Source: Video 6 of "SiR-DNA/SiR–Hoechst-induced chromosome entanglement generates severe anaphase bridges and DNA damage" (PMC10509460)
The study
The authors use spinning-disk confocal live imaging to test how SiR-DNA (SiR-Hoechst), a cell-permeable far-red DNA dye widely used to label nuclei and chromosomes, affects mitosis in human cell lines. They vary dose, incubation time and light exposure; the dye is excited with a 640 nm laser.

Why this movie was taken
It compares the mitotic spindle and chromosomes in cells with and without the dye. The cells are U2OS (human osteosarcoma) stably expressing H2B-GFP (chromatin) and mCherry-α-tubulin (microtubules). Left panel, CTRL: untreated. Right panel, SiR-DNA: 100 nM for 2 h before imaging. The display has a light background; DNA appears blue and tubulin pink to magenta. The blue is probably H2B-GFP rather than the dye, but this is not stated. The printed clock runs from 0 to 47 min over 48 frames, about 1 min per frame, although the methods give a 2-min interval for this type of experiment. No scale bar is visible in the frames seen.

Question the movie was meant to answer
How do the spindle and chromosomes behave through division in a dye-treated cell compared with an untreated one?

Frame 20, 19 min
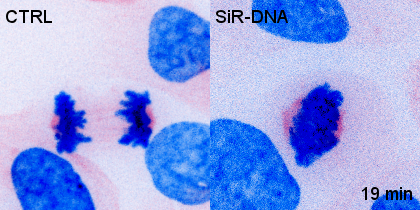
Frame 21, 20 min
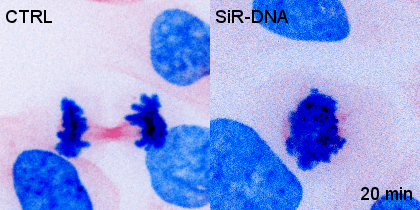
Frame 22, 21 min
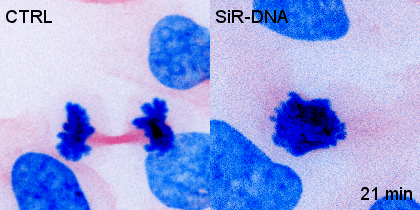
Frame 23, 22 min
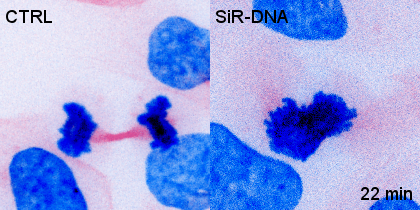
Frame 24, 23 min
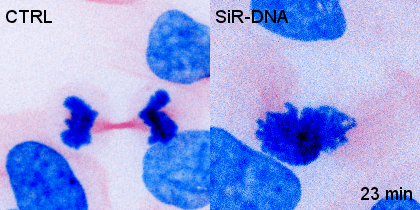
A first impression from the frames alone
Mitotic exit proceeds while sister chromatin stays joined by a thick bridge that thins to a thread. Seen: the plate becomes one undivided mass at 19-20 min, two-lobed at 22 min, thickly bridged at 24 min, a dense strand at 32-34 min and a faint thread at 36-37 min. The control opens a clean gap by 19 min. Known: separase removes cohesin, but topoisomerase II must still decatenate sister arms. Inference: the exit clock runs and kinetochores pull, but arm DNA is not resolved. The join involves much of the chromatin mass, not one lagging chromosome, which favours a genome-wide linkage over a single merotelic error. Bound dye, 640 nm damage, residual cohesin and chance remain open with one cell per condition.

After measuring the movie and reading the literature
DNA dye leaves dividing chromosomes stuck together
In the dye-treated cell the two chromosome sets are never seen to come fully apart while the cell leaves mitosis: their join thins to a strand, then the two forming nuclei press back together; the joining is the defect the paper was written to report.

What is missing comes first: the reader's proposed cause, topoisomerase II failing to untangle sister DNA, cannot be tested in these movies, and the paper does not test it. It has no topoisomerase II inhibitor, PICH/BLM, separase or cohesin experiment, and the authors set mechanism aside in review.

The observation itself holds. When a cell divides, the two copies of each chromosome must come apart as the spindle pulls. In the control, DNA signal between the daughters is at background from frame 20. In the dye cell the plate becomes one mass at frames 20-22, two-lobed at 23, then joined by a neck that falls from 8-11 um to 1.7 um at frames 37-38. The strand's weakest point is 218-253 against a background near 50; close but separate nuclei give only 57-78. The strand is thin rather than faint, and no break is seen. After frame 38 the forming nuclei return to broad contact; whether they touch, overlap or merge could not be resolved. The printed clock probably runs at half speed, judged by eye against Fig 3B.

Counting all movies, 6 of 6 dye cells stay joined and 6 of 6 controls separate. These are chosen examples. Thinning to a strand occurs in 1 of 6. Mitotic exit proceeds here: chromatin decondenses and spindle tubulin is lost without the control's midzone bundle, although tubulin values no longer differ by frames 41-47.

The paper reports the joining as its main result and had already done the experiment the reader asked for. In U2OS, severe bridges occur in 0% of 42 light-only cells, 0% of 46 dye-only cells and 66% of 39 with both. In about 75% of bridged cells (79 scored) no centromeres remain in the middle, which supports joined arms and argues against a single misattached chromosome; about 25% do retain some.

So the reader is right that exit and separation are uncoupled and that the link is broad. The cause remains open. The picture resembles topoisomerase II depletion, SRBD1 loss and PICH loss with ICRF-193, but light-induced crosslinks or residual arm cohesin could look alike. Hence partly supported.

The only unpublished piece is the late course of one cell, which may be stretching followed by nuclear expansion or overlap. A similar collapse after failed anaphase is described for SRBD1 loss. The finding is real, but it is the paper's own headline, so interest is low.

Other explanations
1. Two separate sets overlapping in projection. FOR: single flattened view; frames 20-22 alone cannot exclude it. AGAINST: strand at 218-253 vs 57-78 for nearby unconnected nuclei; CENP-A apart with chromatin between. About 2% for the bridge. For the broad contact after frame 39 it is open (about 50%): the seam test did not resolve it.
2. Light alone or dye alone. AGAINST: 0 severe bridges among 42 and 46 U2OS cells. About 1%.
3. Light-induced DNA-protein or DNA-DNA crosslinks. FOR: needs light and dye; Discussion cites Hoechst/UV histone-DNA crosslinks. AGAINST: no direct test either way. About 35%.
4. Residual arm cohesin. FOR: arms joined while centromeres split. AGAINST: no direct evidence; a light dependence would need explaining. Untested. About 12%.
5. Single merotelic chromosome or ordinary bridge. FOR: ordinary bridges in 25% of light-only and 29% of dye-only U2OS cells. AGAINST: the neck is 8-11 um across at frames 22-25; authors score these separately (Fig S1A). About 2%.
6. Spindle failure first. FOR: tubulin falls sharply. AGAINST: bipolar spindle and aligned plate at frame 19; normal elongation in 25 treated U2OS cells without severe bridges. About 3%.

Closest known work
PMC10509460 (source; opened, read): the same finding, quantified; this is the nearest paper. Left as new: only the late course in 1 cell.
PMC2525683 (topoisomerase II depletion, fly S2 and HeLa; opened, passages): bridges with cohesin degraded and timely exit, i.e. the reader's inferred uncoupling; differs in cause, and there centromeres often fail to disjoin.
PMC11830093 (SRBD1 loss reduces topoisomerase IIa on chromosomes; opened, passages): massive entanglement, brief pull, masses collapse together and decondense; genetic cause. Its collapse makes the re-contact after frame 38 less novel.
PMC4686863 (PICH loss plus ICRF-193, avian cells; opened, passages): sister non-disjunction and aborted cytokinesis; no dye.
PMC5962532 (SiR-Hoechst; opened, passages): DNA damage response and G2 arrest, little change in mitotic duration; no bridges in the passages read. It reports that less laser light did not prevent the interphase effect, unlike the light-dependent bridges here.
PMC4600740 (original SiR-Hoechst; abstract only): minimal toxicity claimed.

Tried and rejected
Neck width and lobe distance at frames 26-31: mask leaks into a neighbour. Automatic control components merged with neighbours, so hand-placed points were used. Right-panel background at frames 18-19 includes the cell. First V2 and V5 dye connectivity values (61, 125) were discarded because points fell on background; redone as 233 and 255. Seam test for contact versus fusion at frames 42-48: dips not distinguishable from nuclear texture, so no conclusion. Bridge DNA mass not attempted (saturated display). Fig 3B match is by eye, not registration.

